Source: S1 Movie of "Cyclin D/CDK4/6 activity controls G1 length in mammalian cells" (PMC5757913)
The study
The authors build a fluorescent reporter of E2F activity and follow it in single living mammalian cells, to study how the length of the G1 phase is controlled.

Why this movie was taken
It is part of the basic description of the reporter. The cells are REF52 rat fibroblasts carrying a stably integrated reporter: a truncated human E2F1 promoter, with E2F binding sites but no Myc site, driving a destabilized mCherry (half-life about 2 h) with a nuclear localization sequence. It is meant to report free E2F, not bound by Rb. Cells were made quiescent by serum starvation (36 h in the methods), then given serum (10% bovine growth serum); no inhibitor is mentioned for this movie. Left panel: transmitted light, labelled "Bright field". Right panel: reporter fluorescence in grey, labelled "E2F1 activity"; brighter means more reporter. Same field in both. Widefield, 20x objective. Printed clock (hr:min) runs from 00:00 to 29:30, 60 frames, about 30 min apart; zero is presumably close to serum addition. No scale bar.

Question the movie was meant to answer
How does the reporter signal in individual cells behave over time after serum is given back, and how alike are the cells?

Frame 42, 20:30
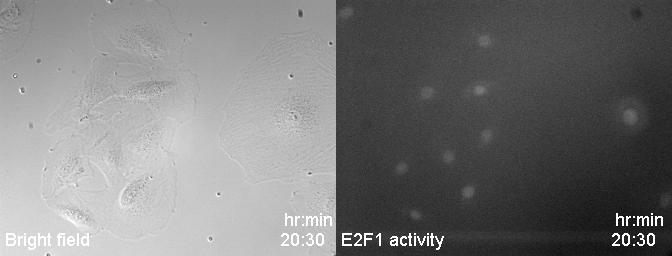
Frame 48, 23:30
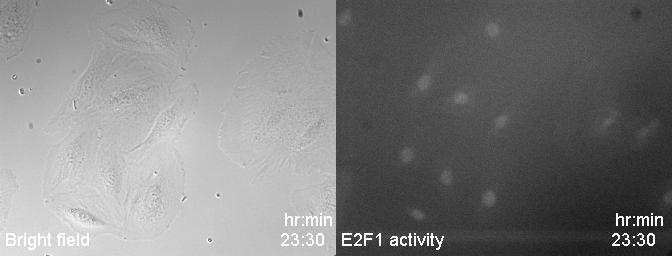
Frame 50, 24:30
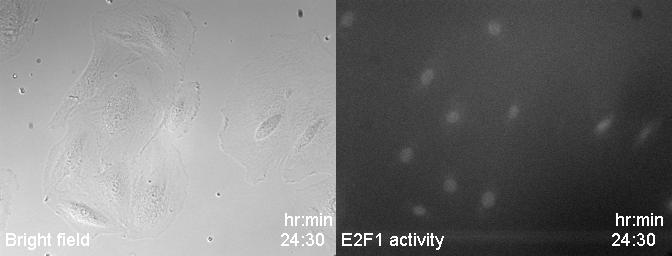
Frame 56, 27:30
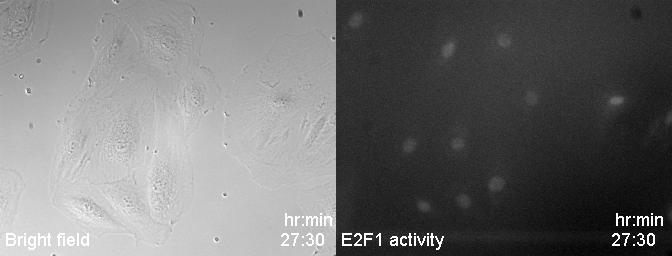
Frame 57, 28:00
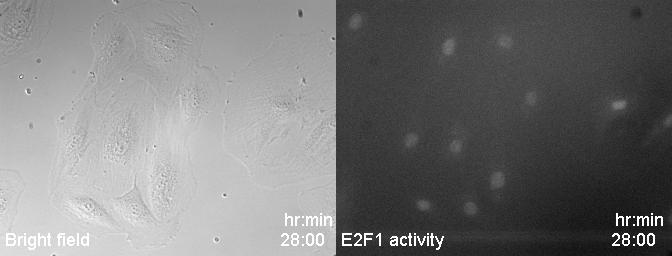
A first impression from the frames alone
Daughters keep E2F reporter through their whole visible second interphase, with no G1 trough. Seen: filled nuclei from 19:00 to 29:30, without any return to the near-background state of 05:00. Known: with a half-life of about 2 h, inherited mCherry should be nearly gone after 10-12 h, so synthesis very likely continues. Inference: the newborn cells may be born with Rb still partly phosphorylated, so the serum-starved G1 is a different state from the cycling one. Alternatives are a reporter half-life longer than stated in these cells, or E2F-independent leak from the truncated promoter.

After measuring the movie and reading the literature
Daughter cells keep their E2F reporter after division
In one movie, eight of eight daughters of serum-restarted rat fibroblasts never fell back to the near-dark state their mothers showed after starvation, and in five of eight the E2F reporter rose during the 10-12 hours that could be watched.

After serum is returned to starved REF52 fibroblasts, each mother stays almost dark for hours, then fills with E2F reporter and divides. Do her daughters go through the same dark phase? In this movie, eight of eight do not.

The tests that would give the cause are missing: no decay chase, no Rb stain, no S-phase marker and no CDK inhibitor at birth. What follows about mechanism is inference.

I followed all eight daughters of the four central cells against a local background, because display brightness jumps between frames. Mothers held about 1100-1300 units at 5-6.5 h and 4700-6400 before mitosis. In three families the daughters together start with about the mother's amount, as partition predicts; family A starts too high, probably because mother A was out of focus. No daughter then approached her mother's early level. Five of eight gained 1.6-2.4-fold, two were near flat, and A2 fell by 22%. Peak brightness changed less (C1 +14%, A2 -30%), as nuclei grew. Empty patches gave -14 +/- 251, and a truly dark cell reads as dark. Only D2 was seen for a complete cycle, 17:00 to 29:30, so 'whole second interphase' holds for one of eight.

The five risers kept rising hours after birth, so they made new reporter whatever its half-life. For A1, A2 and D1 a longer half-life would suffice; the ~2 h value is stated in Methods, not shown, and the movie cannot measure it. Leak is possible, since S2 cells start with a high baseline, but two plotted serum-fed cells under CDK4/6 inhibitor stay near minimum for 15-30 h. Rb phosphorylation carried through mitosis is plausible and unseen, and a very short G1 would look the same.

The paper does not discuss this. Its main traces stop at division. Fig 2f and the heat maps of Figs 2e and 3c run on: the example cell dips to a third and rises at once, some cells stay intermediate, and others return to the minimum. The movie's eight are therefore not a rule for REF52 cells.

Elsewhere the general point is established. Nearest is PMC7213986: a subset of cycling cells leaves mitosis with CDK4/6 active and Rb hyperphosphorylated; PMC5608403 agrees, and PMC11236703 describes intermediate E2F states. What is left as new is the measurement in eight rat fibroblast daughters. The observation is confirmed and the interpretation partly supported. Deciding tests: cycloheximide chase, phospho-Rb within 2 h of division, and CDK4/6 inhibitor at birth.

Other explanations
1. Reporter lives longer than 2 h. Cannot explain the 5 of 8 risers; can explain A1, A2 and D1 (3 of 8). The half-life is stated, not shown. Evidence on it is mixed: cell B's residual signal falls from 1932 to about 1100-1350 in 2 h after time 0, but C and D hardly fall; Fig 2f drops from about 720 to 230 in 4 h, division included. As whole explanation 0.07; as contributor 0.4.
2. E2F-independent leak. Starting baseline is about 20% of the pre-mitotic level here and about 35-50% of peak in the S2 cells. Flat peak signal in daughters fits it. Fig 4b speaks against a large leak in serum. 0.2.
3. A very short G1, with E2F really off for only 1-3 h, hidden by reporter lag and carry-over; fits D2's 12.5 h cycle. 0.25; not separable from the main explanation here.
4. Re-import, maturation or carried-over mRNA: first 1-2 h only. 
5. Display, focus, cell flattening: cannot make the absence of a trough (8 of 8), but may inflate individual fold changes, since peak gains are smaller than summed gains.

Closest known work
Nearest opened: PMC7213986 (passages read): after mitosis a subset of cycling cells already has active CDK4/6 and hyperphosphorylated Rb and raises CDK2 at once; others are low or delayed. Same: the proposed state of newborn cells. Differs: CDK reporters, not an E2F promoter reporter in REF52.
PMC5608403 (passages read): MCF10A cells are born with hypo- or hyperphosphorylated Rb. Differs: other cells, fixed stain.
PMC11236703 (passages read): short-lived E2F reporter, variable intermediate E2F states, slow removal of Rb T373 phosphorylation after anaphase. Differs: no reporter trace through division in the passages I read.
PMC4001917 (Spencer 2013): only as a citation in a check, not opened. PMC6233176 (correction to Dong 2014, same group): search hit only; the original was not found or read.
Left as new: only the numbers for eight REF52 daughters with this reporter.

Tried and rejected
Raw brightness comparison (display offset jumps). First tracking pass missed D1/D2 before frame 39; redone from detected peaks. Phase correlation found no shift over 6 px and missed a clear 16-24 px shift between frames 38 and 39, so it was not used. Half-life from the early decline: too noisy and inconsistent between cells. S2 daughters: too brief. Daughters of cell E (born about 23:00): excluded because tracking jumped and one is compact and very bright; they stay visibly lit, but are not counted.

